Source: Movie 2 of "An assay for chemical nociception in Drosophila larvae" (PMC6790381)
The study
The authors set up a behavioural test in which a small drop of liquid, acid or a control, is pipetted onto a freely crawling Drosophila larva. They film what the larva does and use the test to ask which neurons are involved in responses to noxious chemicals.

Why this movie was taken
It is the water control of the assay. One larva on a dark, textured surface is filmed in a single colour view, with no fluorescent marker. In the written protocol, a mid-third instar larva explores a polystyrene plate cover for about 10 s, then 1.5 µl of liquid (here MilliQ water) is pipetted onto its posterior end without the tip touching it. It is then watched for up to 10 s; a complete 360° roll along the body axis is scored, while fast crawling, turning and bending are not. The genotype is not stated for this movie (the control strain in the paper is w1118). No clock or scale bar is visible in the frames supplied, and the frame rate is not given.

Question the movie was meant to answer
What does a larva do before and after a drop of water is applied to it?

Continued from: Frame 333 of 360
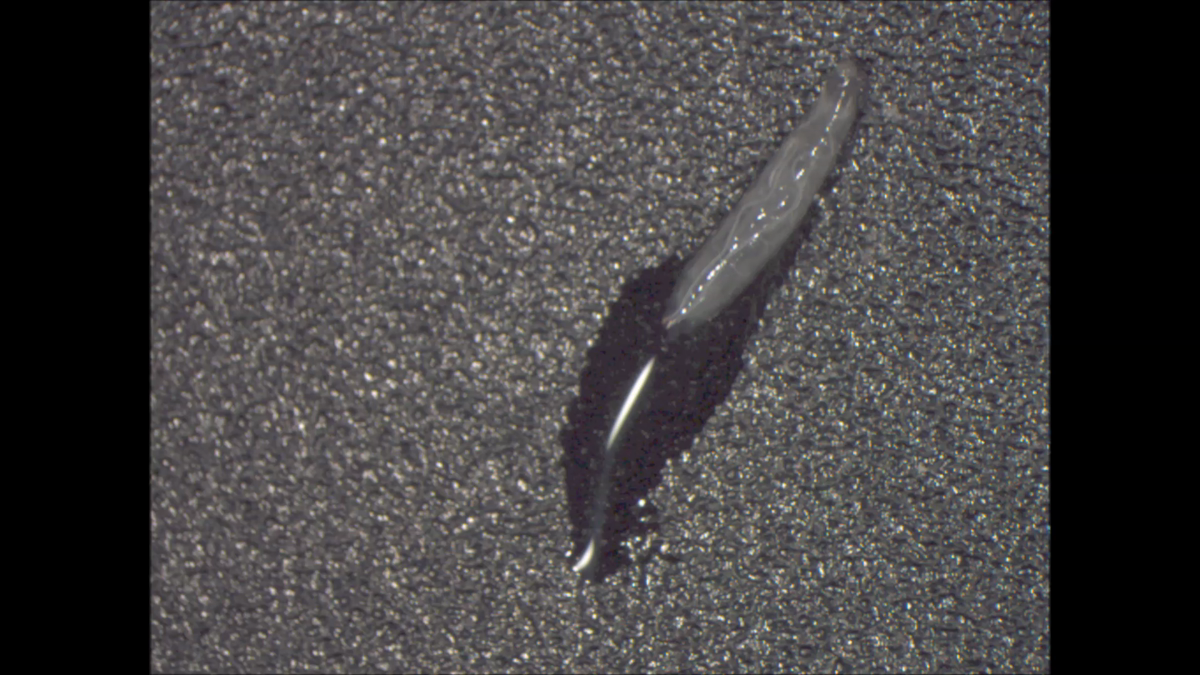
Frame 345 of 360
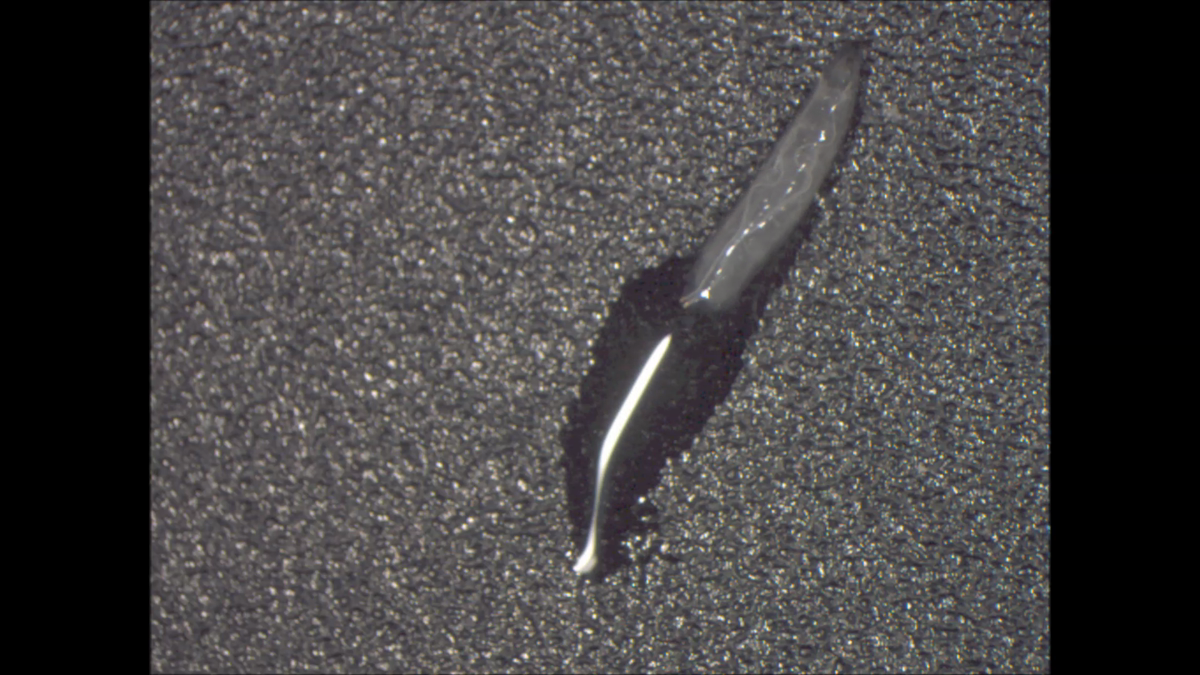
The larva completes the stride already under way, with head and tail advancing together at first and the tail finishing last. The narrow head reaches farther onto dry surface while the spiracles also move forward. The head then blunts and holds its ground as the spiracles keep coming, so the body shortens by a few percent, and finally the head narrows and edges on again. The tail finishes just under a tenth of a body length ahead and the head somewhat less, so the shortening is not fully recovered.

Near-simultaneous movement of the two ends fits the piston phase described in crawling larvae, when head and tail move concurrently and body length stays almost constant (PMC9199175). The late gain by the tail fits posterior longitudinal muscles still shortening while the anterior muscles hold the head blunt. Contraction cannot be followed segment by segment, so the order in which the segments act remains inferred. The tracheal trunks look less wavy in mid-body, probably because those segments are restretching.

The head's left bend straightens and its tip turns slightly right, so steering probably continues. The trunks remain dorsal: the larva crawls with only its rear still on wet ground, and water has not evoked a roll.

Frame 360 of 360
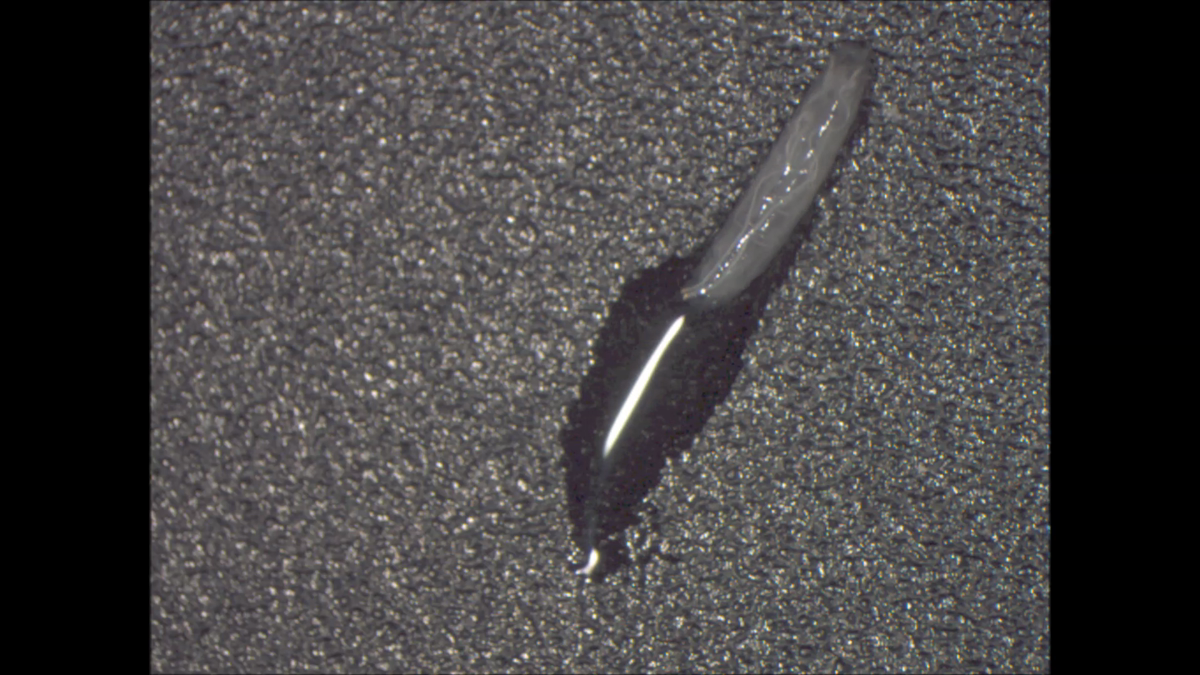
The larva ends the movie between strides, blunting its head in place while the tail makes what may be the next step. The narrow head tip broadens without clearly moving back or forward, as expected if longitudinal muscles shorten the head and thoracic segments against a fixed tip. The spiracles first slip back by about 2% of a body length, probably as the rear restretches after the last stride, then creep forward slightly past their starting place. The body is therefore only a percent or so shorter than at the start, and the mid-body tracheal trunks look wavier. This could be the start of another tail-first wave or simply a pause; the movie stops before the head reaches forward again.

The trunks still lie dorsal, so no complete roll was seen at any point after wetting. In this one larva, water was followed by unbending, probing and uneven crawling, with no visible recruitment of the escape-roll program. Mild touch-evoked avoidance and resumed exploration remain indistinguishable, since the deep bend began before the water arrived.

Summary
The larva moves by contracting body-wall muscles around a fluid-filled cavity, patterned by the ventral nerve cord. In other work, touch and harmful stimuli reach this circuit through different sensory neurons, and strong class IV nociceptor activity can trigger rolling. With no frame rate, times are frame numbers; over two fifths of frames repeat the one before, so frame counts are a poor guide to speed.

The dry larva lay nearly straight (frame 1), then drew in its head and scanned as the pipette approached (by 46). It folded into a deep right-hand hook, mostly before water reached its tail at 77 and ran forward to its head by 79. Water then engulfed it (92), and a second bulge from the pipette collapsed behind the tail by 113. The hook opened, and the head, after one withdrawal, extended past the film by 158. A small tail step was lost completely, then the head swung left as a new step began (203). Uneven crawling followed, with two large tail steps that each slipped back by about two fifths (213–254), then strides that mostly held (254–345). The movie ended between strides, with the tail still on wet ground (360).

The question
Before wetting, the larva paused, scanned and bent deeply (frames 1–76). Afterwards it unbent, probed and crawled most of its body out of the water (77–360). The dorsal tracheal trunks stayed on the upper side, so no 360° roll was seen; this larva would score as a non-responder. The paper's companion movies show what a response looks like: larvae given 5% or 9% HCl curl into a C and roll sideways, starting roughly 95 and 50 frames after wetting, whereas this one does neither in 283 frames. An untreated larva in the normal-locomotion movie also casts its head and bends as far as a U.

The movie clearly answers what this animal did, but only partly what water causes. The bend began before contact and undisturbed larvae bend too, so later crawling could be mild avoidance or resumed exploration. One larva cannot give a response rate, and without a frame rate the 10 s window cannot be checked.

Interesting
1. The larva began withdrawing its head four or five frames after the pipette tip came into view, then hooked rightward, all before wetting. Air currents slow crawling and enlarge head bends in larvae, and chordotonal neurons sense vibration and shape such reactions (PMC3748116); but the untreated larva's U-bends show that this could be spontaneous. Confidence is low. Sham approaches without liquid, with chordotonal neurons silenced, would test it.

2. The larva left about 25° to the right of its starting axis, the side of that hook. In other work, peristaltic waves following a head sweep bring the rear into line with the head (PMC3156121), so the pre-wetting bend may bias the exit direction, making posture at delivery a hidden variable. The turn is clear; the link is a guess, since the head also swung left later. Compare bend side with exit heading across many larvae, including unwetted ones.

3. The first three tail steps after wetting slipped back by all, about 43% and about 40% of their length; the next three slipped by little (under about 15%), as more of the body reached dry plate. Larvae on a lubricated surface also let the tail slide back, and improve with practice (PMC9958210), so weak grip is plausible, but early waves may simply be incomplete. Confidence is moderate in the pattern, low in the cause. Image muscle calcium in larvae crawling on wet and dry plates: complete waves with backslip would favour weak grip.

